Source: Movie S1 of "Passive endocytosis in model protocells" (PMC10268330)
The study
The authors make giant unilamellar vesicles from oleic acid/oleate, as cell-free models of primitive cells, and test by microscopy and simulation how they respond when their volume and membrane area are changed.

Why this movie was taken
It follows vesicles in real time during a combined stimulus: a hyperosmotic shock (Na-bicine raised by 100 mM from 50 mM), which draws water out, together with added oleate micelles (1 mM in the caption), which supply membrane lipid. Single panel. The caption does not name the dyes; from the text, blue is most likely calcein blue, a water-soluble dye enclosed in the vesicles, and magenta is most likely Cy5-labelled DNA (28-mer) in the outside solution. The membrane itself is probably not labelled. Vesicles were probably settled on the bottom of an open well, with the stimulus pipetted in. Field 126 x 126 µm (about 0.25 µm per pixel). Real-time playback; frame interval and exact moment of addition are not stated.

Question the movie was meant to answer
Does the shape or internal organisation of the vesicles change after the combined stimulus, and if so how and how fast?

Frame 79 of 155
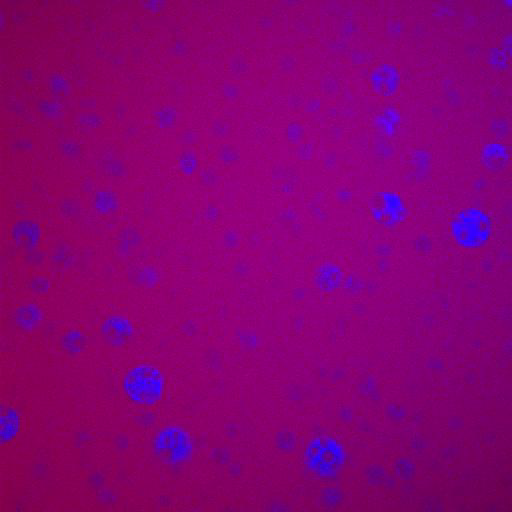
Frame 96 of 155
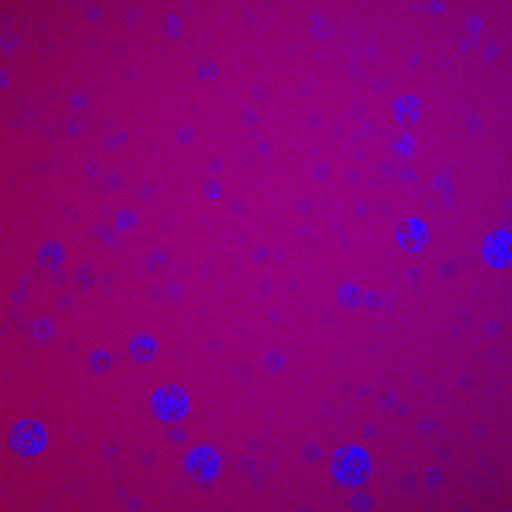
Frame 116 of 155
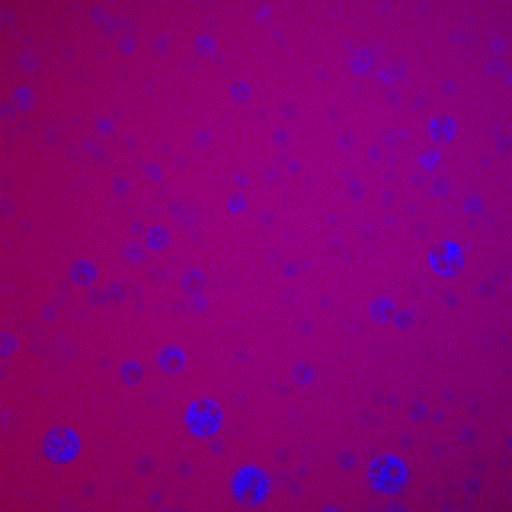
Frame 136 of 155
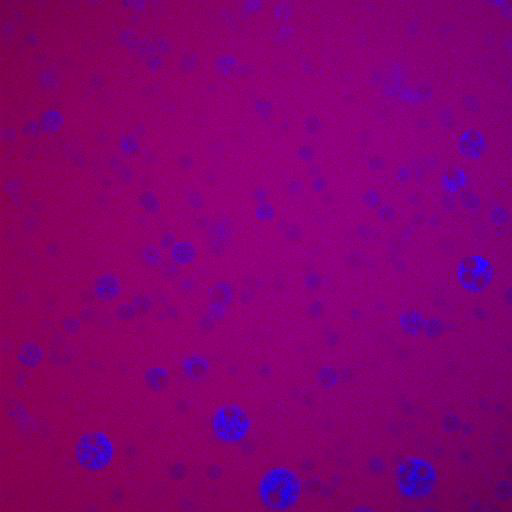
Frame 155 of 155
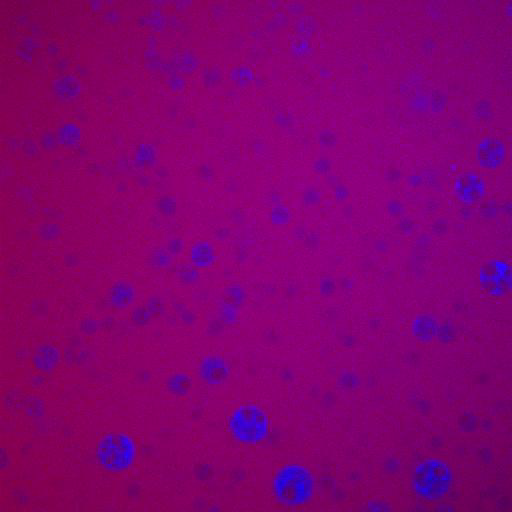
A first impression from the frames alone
Two multi-compartment vesicles seem to lose their round form late, while their neighbours stay stable. Seen: one vesicle is a rounded, pocketed or ring-like body around frames 115-124, then becomes elongated and patchy by about frames 133-136 and stays irregular and faint to the end. A second is round and pocketed at about frames 111-116, becomes an irregular two-part patch by frames 119-128, and then fades into a diffuse cloud that no longer clearly excludes the DNA. Both keep moving roughly with their neighbours, so they have probably not simply stuck to the glass. The notes treat the late state as stable. Inference: some compartmentalised vesicles may fail late, by rupture, opening of crowded inner compartments, or a second slow folding driven by continued lipid uptake. Leaving the focal plane is the main alternative, although vesicles nearby stay sharp.

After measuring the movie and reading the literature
Two "failing" vesicles: one overlap, one unresolved fade
Of two artificial cells that seem to lose their round shape late in the movie, one is still a ring that has come up against neighbours already present, and the other really fades inside a crowded cluster, most likely by leaving the thin focal slice, though a slow failure cannot be excluded.

Said first: nothing in this movie can show where a vesicle is in depth, and one test of my own reading failed. Vesicle 2 does not widen as it fades.

After salt and oleate are added, oleate vesicles fold inward and become spheres holding pockets of outside, DNA-containing fluid. The first reader saw two of these lose their round form and suggested late failure. The change in appearance is real in both. Rupture is shown in 0 of 2, and a ring is shown to persist in 1 of 2.

Vesicle 1 is a ring of calcein round a DNA-filled cavity. A separate calcein blob lies about 28 px below it at frame 99, closes to about 16 px (about 4 um) and stays; a small dark vesicle joins. The late 'elongated patchy body' is this row. A ring-plus-blob fit describes every frame sampled (R2 0.81-0.95; ring alone at most 0.76) and still finds the ring at frame 151. Erasing the fitted ring returns 0.02-0.08, so a missing ring would have been noticed. It is not unchanged: calcein is down 35% from frame 111, the fitted radius shrinks by about a quarter, and the left wall thins. It was just as lopsided at frame 99, facing another way, and DNA in the cavity never rises to bath level. Rotation of an off-centre cavity is my inference.

Vesicle 2 truly loses its ring at about frames 122-131. It rises into view, peaks near frame 118 and then dims. A joint fit of five bodies gives a smooth halving of calcein from frame 107 to 133. For movement through the slice: the bright neighbour rises and falls in both signals and the dark neighbour strengthens within the same cluster. Against it: constant width, a calcein:exclusion ratio falling from 3.5 to 2.6, and a plume beside it that was not clearly separate before frame 119. The ratio fall is partly field-wide, since exclusion rises at the median while calcein does not in 77 tracked vesicles; 14% of those fall below 60% of early calcein, so fading is not special. I put overlap plus partial defocus at about 65% for this vesicle, with leak, rupture or refolding sharing the rest.

In Movies S3 and S8, 0 of 122 and 0 of 78 vesicles followed to the end dropped abruptly, but 34 and 48 were lost and the imaging differs.

The paper reports no late failure; its figures show off-centre cavities, blurred vesicles and touching neighbours, and compartments that persist for hours. The finding is best filed as mainly an imaging artefact, with one vesicle unresolved. A z-stack with a membrane dye would decide it.

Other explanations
(1) Rupture. Vesicle 1: against, ring fitted to f151; about 3%. Vesicle 2: for, calcein halves by f133, ring lost, width constant; against, gradual, no step, earlier rise; about 10%. 
(2) Slow leak or deflation. Vesicle 1: for, dimming and smaller fitted radius; against, cavity and exclusion persist; about 7%. Vesicle 2: for, calcein falls more than exclusion (3.5 to 2.6); against, the field shows a fall in the same ratio; about 10%. 
(3) Vesicle 1 inner compartment opening to the bath: for, left wall thins; against, equally lopsided at f99 and cavity Cy5 does not rise; about 5%. 
(4) Second slow folding or splitting of vesicle 2: for, the north-east plume appears beside it as the ring is lost; against, its calcein:exclusion of about 5 differs from vesicle 2 and a bump is already present at about f119; about 15%. 
(5) Docking or hemifusion in the clusters: contact distance plateaus in vesicle 1; cannot be told from packing without a membrane dye. 
(6) Compression or bleaching alone: blocks distort outlines, but global drift is only 1-2%; not sufficient.

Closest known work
PMC10268330 (opened; source, nearest): same vesicles and stimulus; compartments persist for hours; no late failure reported for this movie. PMC8785185 (opened, passages only): DOPC giant vesicles deform under glucose stress, keep that shape for hours, and form inner daughters on rinsing; same inward budding, different lipid and trigger; no late loss in the passages read. PMC9224789 (listing only, not opened): review of giant-vesicle deformation and division. Left as new: nothing established; only an unresolved fade in one vesicle. Searches were few and mostly returned unrelated papers.

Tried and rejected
My first statement that vesicle 2 keeps a constant calcein:exclusion ratio came from a disc that caught neighbours; the five-body fit shows a fall from 3.5 to 2.6, so it is withdrawn. Defocus by widening was tested and not found. Disc signal for vesicle 1 was replaced by a ring + blob fit because the blob enters the disc. Kymographs carry steps from hand-track interpolation and compression blocks and are not used for timing. The S3 vesicle that turns cloudy and compact again beside sharp neighbours could be refolding as well as defocus, so it is only an illustration. Fits after f135 for vesicle 2 are not used for identity.

